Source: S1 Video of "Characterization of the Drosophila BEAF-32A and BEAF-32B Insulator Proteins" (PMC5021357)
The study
The authors characterise two related DNA-binding insulator proteins of Drosophila, BEAF-32A and BEAF-32B. They map how the proteins bind each other, test which parts are needed in flies, and film fluorescently tagged versions in living embryos during mitosis.

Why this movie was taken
It is a comparison movie for the films of tagged BEAF. It shows a living syncytial Drosophila embryo (nuclei dividing in a shared cytoplasm, before cells form) carrying a transgene for the histone H2Av fused to EGFP (green), with a wild-type BEAF gene. Tagged BEAF is not in this movie. Single green channel, one panel; the embryo was dechorionated, covered in halogen oil and viewed on a confocal microscope with a 40x oil lens. The printed clock runs from 0 to 3000 s over 101 frames, so about 30 s per frame (the first frame's clock is labelled Ks, the last s). No scale bar is given.

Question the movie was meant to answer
Where is the tagged histone during interphase and the stages of mitosis, and how much background signal is there in the green channel?

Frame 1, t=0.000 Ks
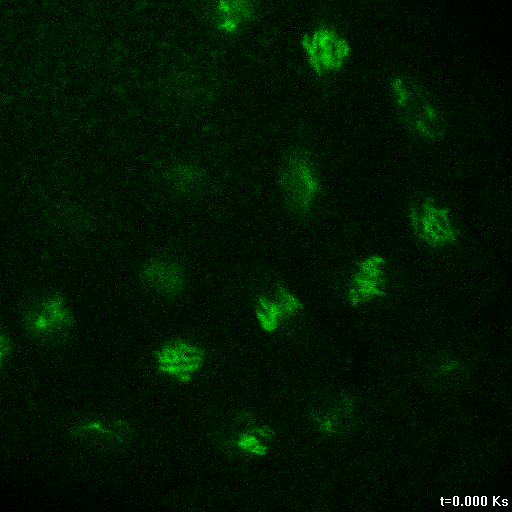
This is a syncytial Drosophila embryo, in which nuclei share one cytoplasm and divide without cytokinesis. Maternally supplied proteins drive rapid, nearly synchronous cycles of S phase and mitosis, with almost no gap phases. H2Av, the fly's H2A.Z-type histone variant, is built into nucleosomes, so H2Av-EGFP reports where chromatin is and how tightly it is packed. Because it should stay on DNA throughout mitosis, it gives the reference against which tagged BEAF can be judged, and the surrounding cytoplasm shows the background in this channel.

The chromosomes are fully condensed and probably at the metaphase-to-anaphase transition. No round nuclear outline remains. Each in-focus figure is a compact mass of thick arms, many lying parallel as they do when kinetochore microtubules pull on them. One figure near the right flank is stretched, with two bright halves and a dimmer gap between them, and another by the lower flank is also drawn out, so sister chromatids have probably begun to part there. The other masses are still single, so a few may be in metaphase. H2Av therefore stays on mitotic chromosomes.

The cytoplasm carries a faint haze, strongest on the upper left, which could be unincorporated histone (other work shows maternal H2Av stored on lipid droplets), yolk autofluorescence or detector noise. The dim, diffuse figures there probably lie outside the focal plane on the curved surface, so their faintness need not mean less histone. The few, widely spaced figures fit a cycle before the crowded cycle 14, but without a scale bar one frame cannot fix the number.

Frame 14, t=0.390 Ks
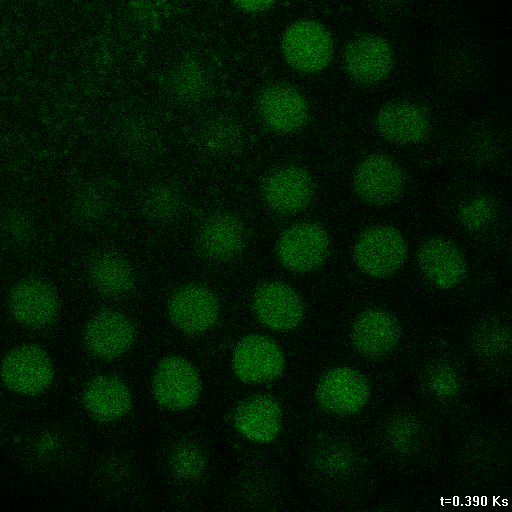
The nuclei have finished mitosis and returned to interphase within minutes, while their H2Av-EGFP stayed with the DNA. By 30 s most in-focus chromosome masses had resolved into paired sister sets with arms trailing toward each other, and by 60 s the sets were compact and far apart in late anaphase.

The sister sets then compacted and rounded up by about 120–180 s. They swelled quickly until about 270 s, widening by roughly 40% between 150 and 270 s as H2Av-EGFP dimmed by about a quarter, and then more slowly into larger, almost uniform spheres. Probably the nuclear envelope re-formed and imported proteins while the chromatin decondensed, spreading the tagged histone through a larger volume. The dimming is much less than such swelling would cause by dilution alone, so it need not mean histone loss. S phase has probably begun, since these cycles lack a G1, but H2Av cannot show replication directly.

Daughter nuclei now number roughly twice their parents and are fairly evenly spaced, probably by microtubule asters. Cytoplasmic signal stays low, with weak specks.

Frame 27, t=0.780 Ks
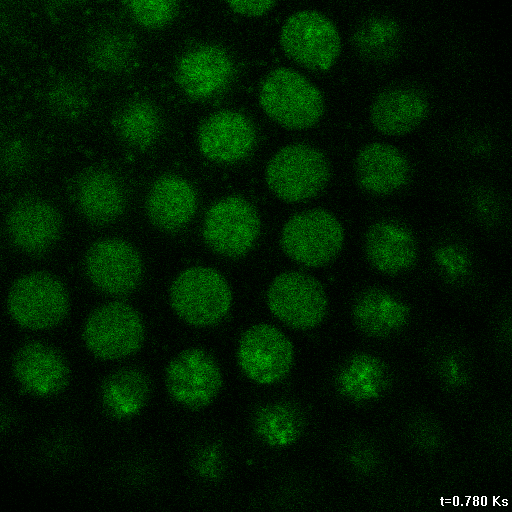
The nuclei stay in one long interphase and keep growing. None divides, and the central ones widen by about a fifth while H2Av-EGFP remains nearly uniform inside them. Nuclear import and DNA replication probably drive this growth. Central nuclei do not dim as they swell but brighten by roughly a tenth, which fits continued import of maternal H2Av; in other embryos H2Av-GFP enters nuclei at a fairly constant rate through interphase (PMC6089599). Small focus changes could add to the brightening.

Nuclei toward the lower and right flanks show brighter clumps, increasingly from about 600 s, and some of their profiles shrink. Faint nuclei on the opposite side meanwhile sharpen and brighten. This opposite pattern suggests that the embryo shifted relative to the optical section, supporting the earlier focal-plane explanation. The clumps may be heterochromatin near the apical caps, where centromeres cluster in other work on these embryos, or the start of chromatin condensation. Smooth central nuclei argue against synchronous prophase.

Weak specks scatter through the cytoplasm among the upper-left nuclei and are clearer than before. They could be H2Av-bearing lipid droplets or autofluorescent yolk.

More than ten minutes without division makes an early surface cycle, such as cycle 10, unlikely unless the embryo is cool.

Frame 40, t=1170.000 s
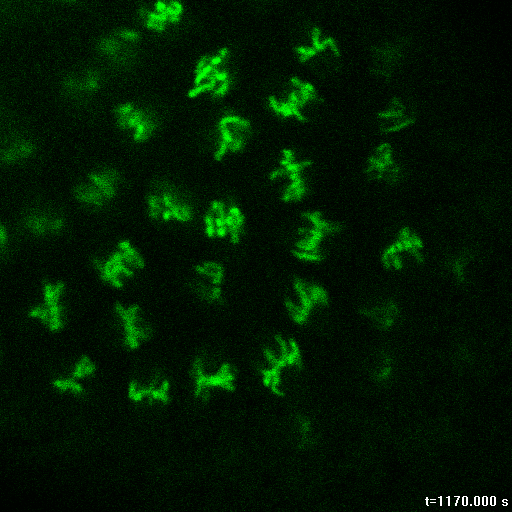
The nuclei have left interphase and entered mitosis, and H2Av-EGFP stays on the chromosomes throughout. Central nuclei were smooth until about 840 s, turned granular by 900 s, and by 930–960 s held coarse threads, probably because rising Cdk1 activity drives condensin-dependent compaction. Lower-flank nuclei had already collapsed into irregular bars by 960 s, and several upper nuclei were also ahead of the centre, so mitosis did not start everywhere at once, but the lag across the field was only about 30–60 s. The clumps I noted at the flank earlier may have been early condensation as well as a focal effect.

The round nuclear outlines were lost in most nuclei by 990 s and in nearly all by 1020 s, consistent with the nuclear envelope opening and spindle microtubules capturing chromosomes. The cytoplasmic haze steps up by about a sixth between 900 and 930 s and creeps to about 30% above its interphase level by 1170 s. Unbound H2Av-EGFP escaping as envelopes become leaky would explain this, though out-of-focus light could contribute.

From 1020 to 1170 s the change is slow: brighter, compact chromosomes gather into clusters with projecting arms, in late prometaphase or approaching metaphase. No nucleus shows clearly separated sister sets, so the spindle checkpoint is probably still restraining anaphase.

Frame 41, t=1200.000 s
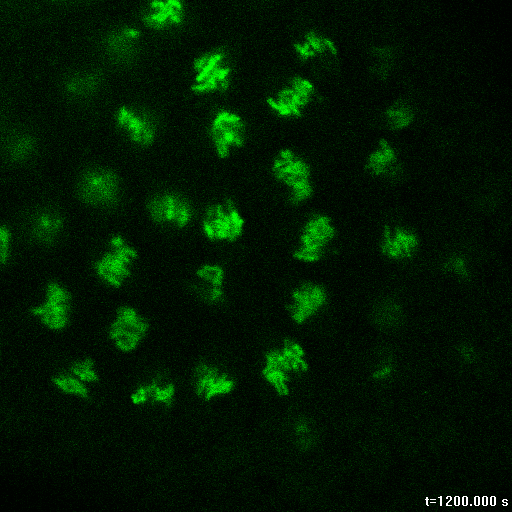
The chromosomes have probably just entered anaphase. After about two minutes of slow gathering, clusters across the field change within a single 30 s interval. Thick, well-separated arms give way to broader, fuller masses of finer, closely packed strands. One nucleus on the lower left shows it best: its narrow forked bar has become a wide oval with darker gaps between strands. This fits sister chromatids coming apart after the checkpoint is satisfied, when APC/C activates separase to cut cohesin.

No nucleus yet shows two cleanly separated sets moving to opposite poles, so this is the very start at most. Chromosomes moving during the scan, or a small focus change, could also soften the arms. One small central nucleus changes little, perhaps because it is cut near its edge or lags behind. The near-simultaneous change suggests any mitotic wave is now too fast or too shallow to resolve at this frame rate. H2Av-EGFP remains on the chromosomes, with no visible rise in cytoplasmic signal.

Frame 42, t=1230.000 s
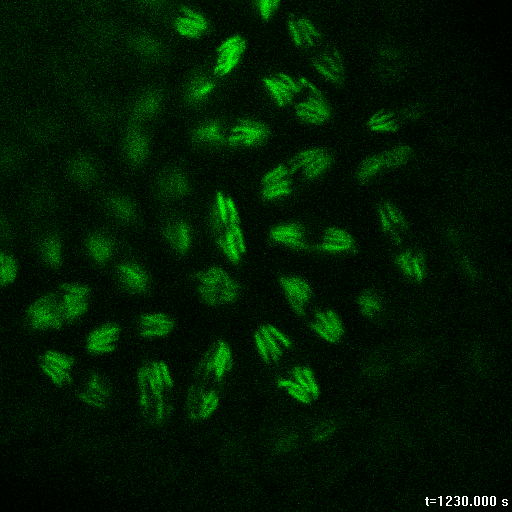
The chromosomes are now in full anaphase, confirming that sister chromatids were just coming apart at 1200 s. Within 30 s most clusters have resolved into paired daughter sets, each made of long arms lying parallel to the line of separation. This is the pattern expected when kinetochore microtubules pull centromeres poleward and the arms trail behind, probably helped by sliding microtubules lengthening the spindle.

Pairs range from sets with arms still overlapping to clearly parted ones, and in one parted pair a faint strand reaches between the sets, probably a long trailing arm. The central nucleus that changed little before is now larger but shows no clear pair; its spindle may be tilted and seen nearly end-on, or it may lag. Spindle axes differ between neighbours, though many lie nearly in the imaging plane.

The upper-left chromosomes have become fainter and more blurred, while new faint sets appear beyond the lower flank. The cortex has probably shifted in depth within the same 30 s, so the section now cuts a little deeper, and this fading is not loss of histone.

H2Av-EGFP stays on the arms, with cytoplasm still dark.

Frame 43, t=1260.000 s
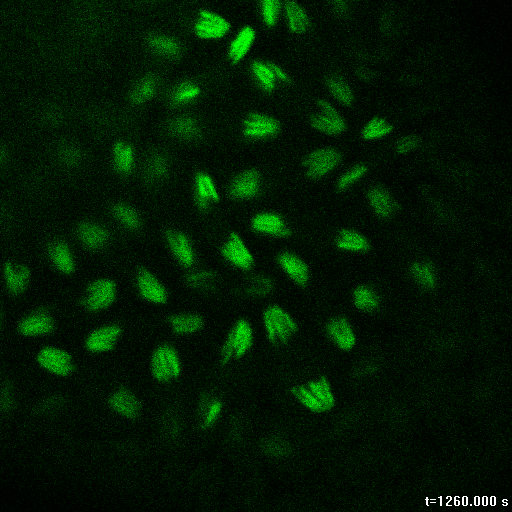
The chromosomes have reached late anaphase, as each daughter set has travelled well clear of its sister within 30 s. In the long central pair whose arms still met at 1230 s, the distance between sets has roughly doubled. Kinetochore fibres shorten and the spindle probably elongates to drive this, the latter helping spread daughters through the shared cytoplasm, where they now lie at more even spacing.

Separate arms are merging into compact ovals and wedges, probably as arms draw in behind the centromeres and pack together. A few sets still trail arms, so they may be slightly behind. The strand between one parted pair is gone, leaving only a short tail pointing toward the sister, which supports a long trailing arm rather than a lasting bridge.

The doubtful central nucleus seems to have divided too: two faint masses flank its former position, probably partly out of focus. H2Av-EGFP stays on the chromosomes, brighter in many sets as they compact, and no nuclear swelling has begun.

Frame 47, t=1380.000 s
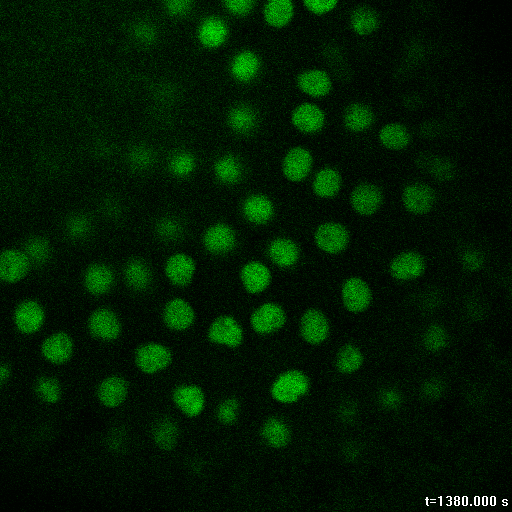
The nuclei have passed through telophase and re-formed as early interphase nuclei. By 1290 s most separate chromosome arms had merged into smooth spindle shapes, which shortened and rounded, mostly by 1350 s. Membranes probably closed around each chromatin mass as falling Cdk1 activity allowed envelope assembly. Most nuclei have since become rounder and slightly fuller, often dimmer, consistent with import and decondensation starting to spread H2Av-EGFP. Some still carry notches, perhaps where chromatin groups have not fully merged.

The longest trailing tail persisted until about 1320 s and was then drawn into its nucleus, further support for a lagging arm. The two faint masses beside the doubtful central nucleus sharpened into separate round nuclei, so it did divide. They lie about as far apart in the plane as neighbouring sisters, so the spindle was probably not steeply tilted but sat at a slightly different depth. One lower nucleus remains unusually large and bright. It parted from a sister in the usual way and drew its arms in later than its neighbours, so late compaction or a favourable section is likelier than failed segregation, although extra chromosomes are not excluded.

Upper-left nuclei have dropped out of the section, leaving smooth haze there, so the cortex has shifted further in depth during division.

Late anaphase to rounding took about 90 s, as in the first division. Anaphase-to-anaphase took about 20 minutes and threads-to-rounding about 7 minutes. In other embryos the cycle lengthens toward 19 minutes by cycle 13 (PMC6089599) and mitosis is longer in cycle 13 than in cycles 10–12 (PMC3813724), which favours mitosis 13 unless cooling slowed an earlier cycle.

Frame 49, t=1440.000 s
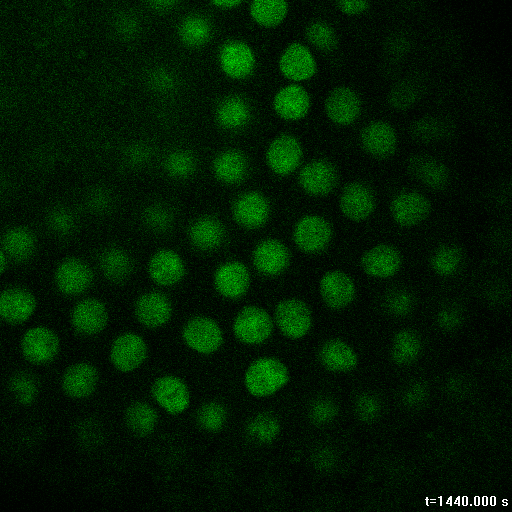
The nuclei have re-entered interphase fully and are swelling quickly. Many central ones have widened by about a sixth in 60 s, which for a sphere is over half again the volume, while H2Av-EGFP has become about a fifth dimmer and more even inside sharp outlines. Resealed envelopes are probably importing proteins as chromatin loosens. Dilution alone would dim them by more than a third, so the fall fits swelling with some histone import rather than loss, and the cytoplasm shows no rise that would suggest release.

Most notches have filled, as in the central nucleus indented at 1380 s, supporting incomplete merging of chromatin groups. One lower nucleus instead keeps a dark internal groove, perhaps an envelope fold or a chromatin-poor gap. The unusually large nucleus also expands but keeps its size lead and a small indentation, so it has not simply lagged in decondensing.

The nuclei drift together toward the left flank by about half a nuclear width in this minute, unequally, so some neighbours separate and others close. Such collective displacement after anaphase is a regular feature of other syncytial embryos, where it is ascribed to the cytoskeletal layer holding the nuclei (PMC3813724). Here it probably combines with aster-driven spacing, though movement of the whole embryo could contribute.

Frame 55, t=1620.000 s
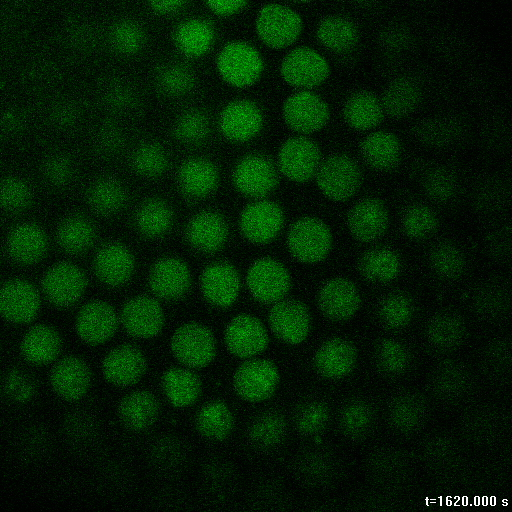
The nuclei continue their interphase expansion, and the fastest phase is now ending. Well-focused central nuclei widen by about a fifth, mostly before about 1560 s, which for spheres would add about 70% to their volume. H2Av-EGFP becomes smooth and only about 15% dimmer, so continued histone import probably offsets much of the dilution. DNA replication is probably under way but is not reported directly.

The nuclei stopped their leftward drift by about 1500 s and then moved part of the way back, so the displacement after anaphase was a transient excursion of roughly one nuclear width and not a lasting flow.

The unusually large nucleus has lost most of its size lead as its neighbours caught up, and its indentation has largely filled. This weakens my suggestion of extra chromosomes; an early start to expansion or a different focal depth could explain it. The grooved lower nucleus stays small and uneven, perhaps delayed or cut off-centre.

Lower and right-flank nuclei again show bright clumps only minutes after telophase, while upper-left nuclei come into focus. That timing makes early mitotic condensation unlikely here and favours apical heterochromatin, exposed as the embryo shifts through the optical section.

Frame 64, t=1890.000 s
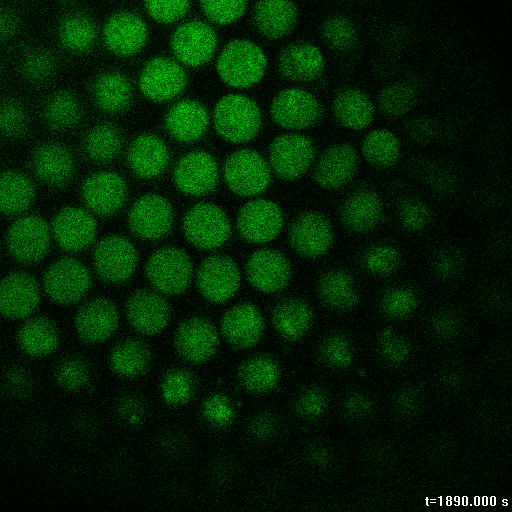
The nuclei remain in interphase and their expansion has slowed sharply. Central nuclei that were already well focused widen by only about a tenth or less in 270 s, stay smooth, and show no threads or division. H2Av-EGFP does not fade as they enlarge, which suggests that histone import keeps pace with growth, probably during S phase.

The larger changes are probably mechanical. Upper-left nuclei sharpen and widen steadily while lower and right-flank profiles shrink, so the cortex seems to keep tilting or sinking through the optical section, as in the previous interphase. Clumps persist in the shrinking profiles for minutes without becoming threads, strengthening the case for apical heterochromatin over early condensation. The nuclei coming into focus are mostly smooth, perhaps because they are being cut nearer their basal side.

About 11 minutes after anaphase, the lack of condensation fits either a repeat of the last cycle, whose threads came after roughly 15 minutes, or the long interphase 14.

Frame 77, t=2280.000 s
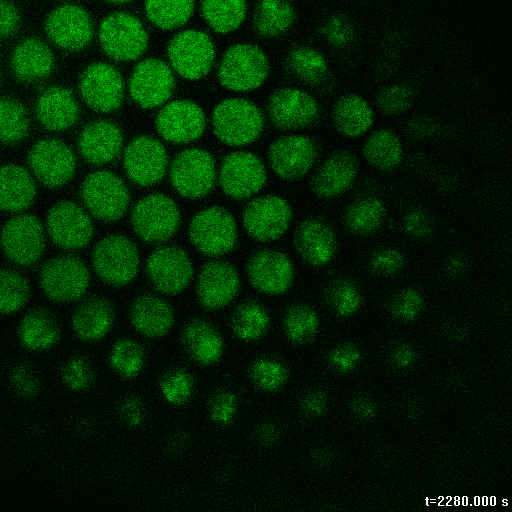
The nuclei have stayed in interphase longer than in the previous cycle. It is now nearly 18 minutes since anaphase, yet no nucleus has threads or has divided, whereas central nuclei turned granular at about 14–15 minutes last time. A simple repeat is now less likely. In other work, these interphases lengthen as late-replicating DNA slows S phase and Chk1 restrains Cdk1, most strongly in cycle 14. The delay fits that, but a cooler embryo or a lengthened cycle 13 remains possible.

Central nuclei widen only slightly, so import-driven growth is probably near its end. Upper-left nuclei grow wider and sharper as lower-flank profiles shrink, extending the tilting or sinking of the cortex. Clumps spread inward to nuclei that were smoother at 1890 s, and in several they lie on the side facing the outer flank. On a curved cortex that side should be apical, which supports apical heterochromatin. Faint graininess in a few upper nuclei is too weak to call condensation.

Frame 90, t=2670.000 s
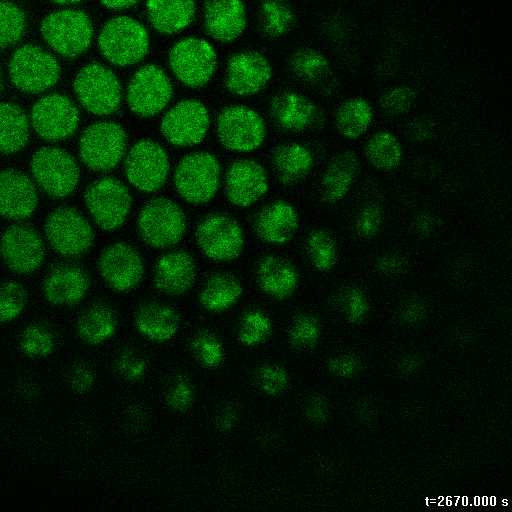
The nuclei remain in interphase about 24 minutes after anaphase, longer than the whole previous cycle. None has divided or formed the clear threads that filled nuclei before the last mitosis. This strengthens the case for cycle 14, when Cdc25 loss halts the synchronous divisions in other work, though a slowed cycle 13 is still possible.

Import-driven growth seems to be over: well-focused central nuclei hold their width while upper-left profiles still widen and lower and right-flank ones shrink or fade, as the cortex continues to tilt or sink through the section.

H2Av-EGFP becomes patchier in the more central nuclei, especially after about 2550 s, with bright clumps or bands beside dimmer gaps. The inward spread from the flank again fits a more apical cut through heterochromatin. Chromocentres probably also mature in a long interphase, and very early condensation cannot be excluded. Several outlines become slightly angular, perhaps from cytoskeletal forces or envelope remodelling. The cytoplasm stays dark.

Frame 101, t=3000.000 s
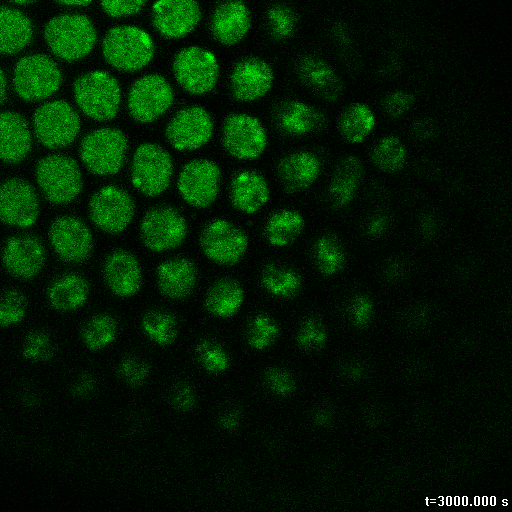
The nuclei are still in interphase at the end of the movie, about 30 minutes after anaphase, which makes cycle 14 the likeliest reading, though the movie cannot exclude a slowed cycle 13.

The chromatin is becoming more differentiated. From about 2820–2880 s, several formerly smooth central nuclei show compact H2Av-EGFP foci at their rims, and some foci persist to 3000 s. They are probably pericentric heterochromatin gathering into chromocentres, which mature in cycle 14 in other work. Before the last mitosis, granular nuclei formed threads within about a minute, so these lasting foci argue against prophase. They lie on different sides of their nuclei, which weakens my idea that clumps consistently face the outer flank, although a more apical cut could still be revealing them.

Some central profiles narrow slightly and lower ones fade, consistent with continued tilting; early apical-basal elongation of nuclei is possible but cannot be seen in one section. H2Av-EGFP stays nuclear, with little cytoplasmic background.

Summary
A syncytial embryo's nuclei share one cytoplasm, where maternal proteins drive rapid, nearly synchronous rounds of replication and mitosis. H2Av-EGFP sits in nucleosomes, so it reports chromatin position and packing. The movie opens at about anaphase onset (0 s); sister sets had parted by 30 s, reached late anaphase by 60 s and rounded up by 120–180 s. They swelled, probably by nuclear import, through an interphase lasting until about 900 s. Chromatin then condensed into threads by 930–960 s, and nuclear outlines were lost by 990–1020 s. Chromosomes gathered slowly until 1170 s, probably held by the spindle checkpoint, then separated at about 1200–1230 s and parted widely by 1260 s. Nuclei rounded by 1350–1380 s, doubling in number, drifted together by about one nuclear width until 1500 s and swelled fastest until about 1560 s. They stayed in interphase until 3000 s, about 30 minutes after anaphase, and some developed lasting bright foci. The second division was therefore probably mitosis 13, followed by the long cycle 14, although a slowed earlier cycle remains possible.

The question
The movie answers the localisation part clearly for most stages. H2Av-EGFP fills interphase nuclei almost uniformly (1890 s), with some brighter foci later (3000 s). It stays on condensing threads (960 s), prometaphase chromosomes (1170 s), separating chromatids (0–30 s, 1230–1260 s) and telophase masses (1290–1350 s). It is back in round nuclei by 1380 s. Metaphase is only partly covered, because no unambiguous aligned plate was caught at 30 s sampling.

Background is answered partly. The cytoplasm stays far darker than chromatin but is not constant. Its faint haze steps up by about a sixth at 930 s, as nuclei reach the thread stage, and is about 30% above its interphase level by 1170 s, which fits a small unbound histone pool leaving nuclei. Weak specks lie among the upper-left nuclei. The paper's H2Av-mRFP film (S2 Video) also shows cytoplasmic specks and a mitotic rise, so part of this signal is probably histone, perhaps on lipid droplets, which store H2Av in other embryos (PMC6089599). Without an embryo lacking EGFP, however, free histone, autofluorescence and detector noise cannot be fully separated.

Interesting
First, compact foci appear at the rims of several central nuclei from about 2820 s and some persist. They could be pericentric heterochromatin maturing into chromocentres during cycle 14. I am moderately confident, because drift toward a more apical section could also reveal them. Z-stacks with HP1a or satellite-DNA labels, and a count of nuclear density to fix the cycle, would test this.

Second, H2Av-EGFP dims only to about 70% between 1380 and 1560 s, where swelling alone would leave about 40%, then holds steady or brightens slightly. Histone import may keep pace with growth. Confidence is moderate, since focus shifts affect brightness and H2Av import is reported to fall sharply by cycle 14 (PMC6089599). Integrated intensity from whole-nucleus stacks, with photobleaching recovery and a PCNA marker for S phase, would measure import against replication.

Third, one chromatin tail outlasted its neighbours', until about 1320 s, and then entered its nucleus. It probably was a long or late-resolving arm; its cause is a guess. Faster three-dimensional imaging with centromere and chromosome-specific labels would distinguish late replication, entanglement and ordinary arm length.

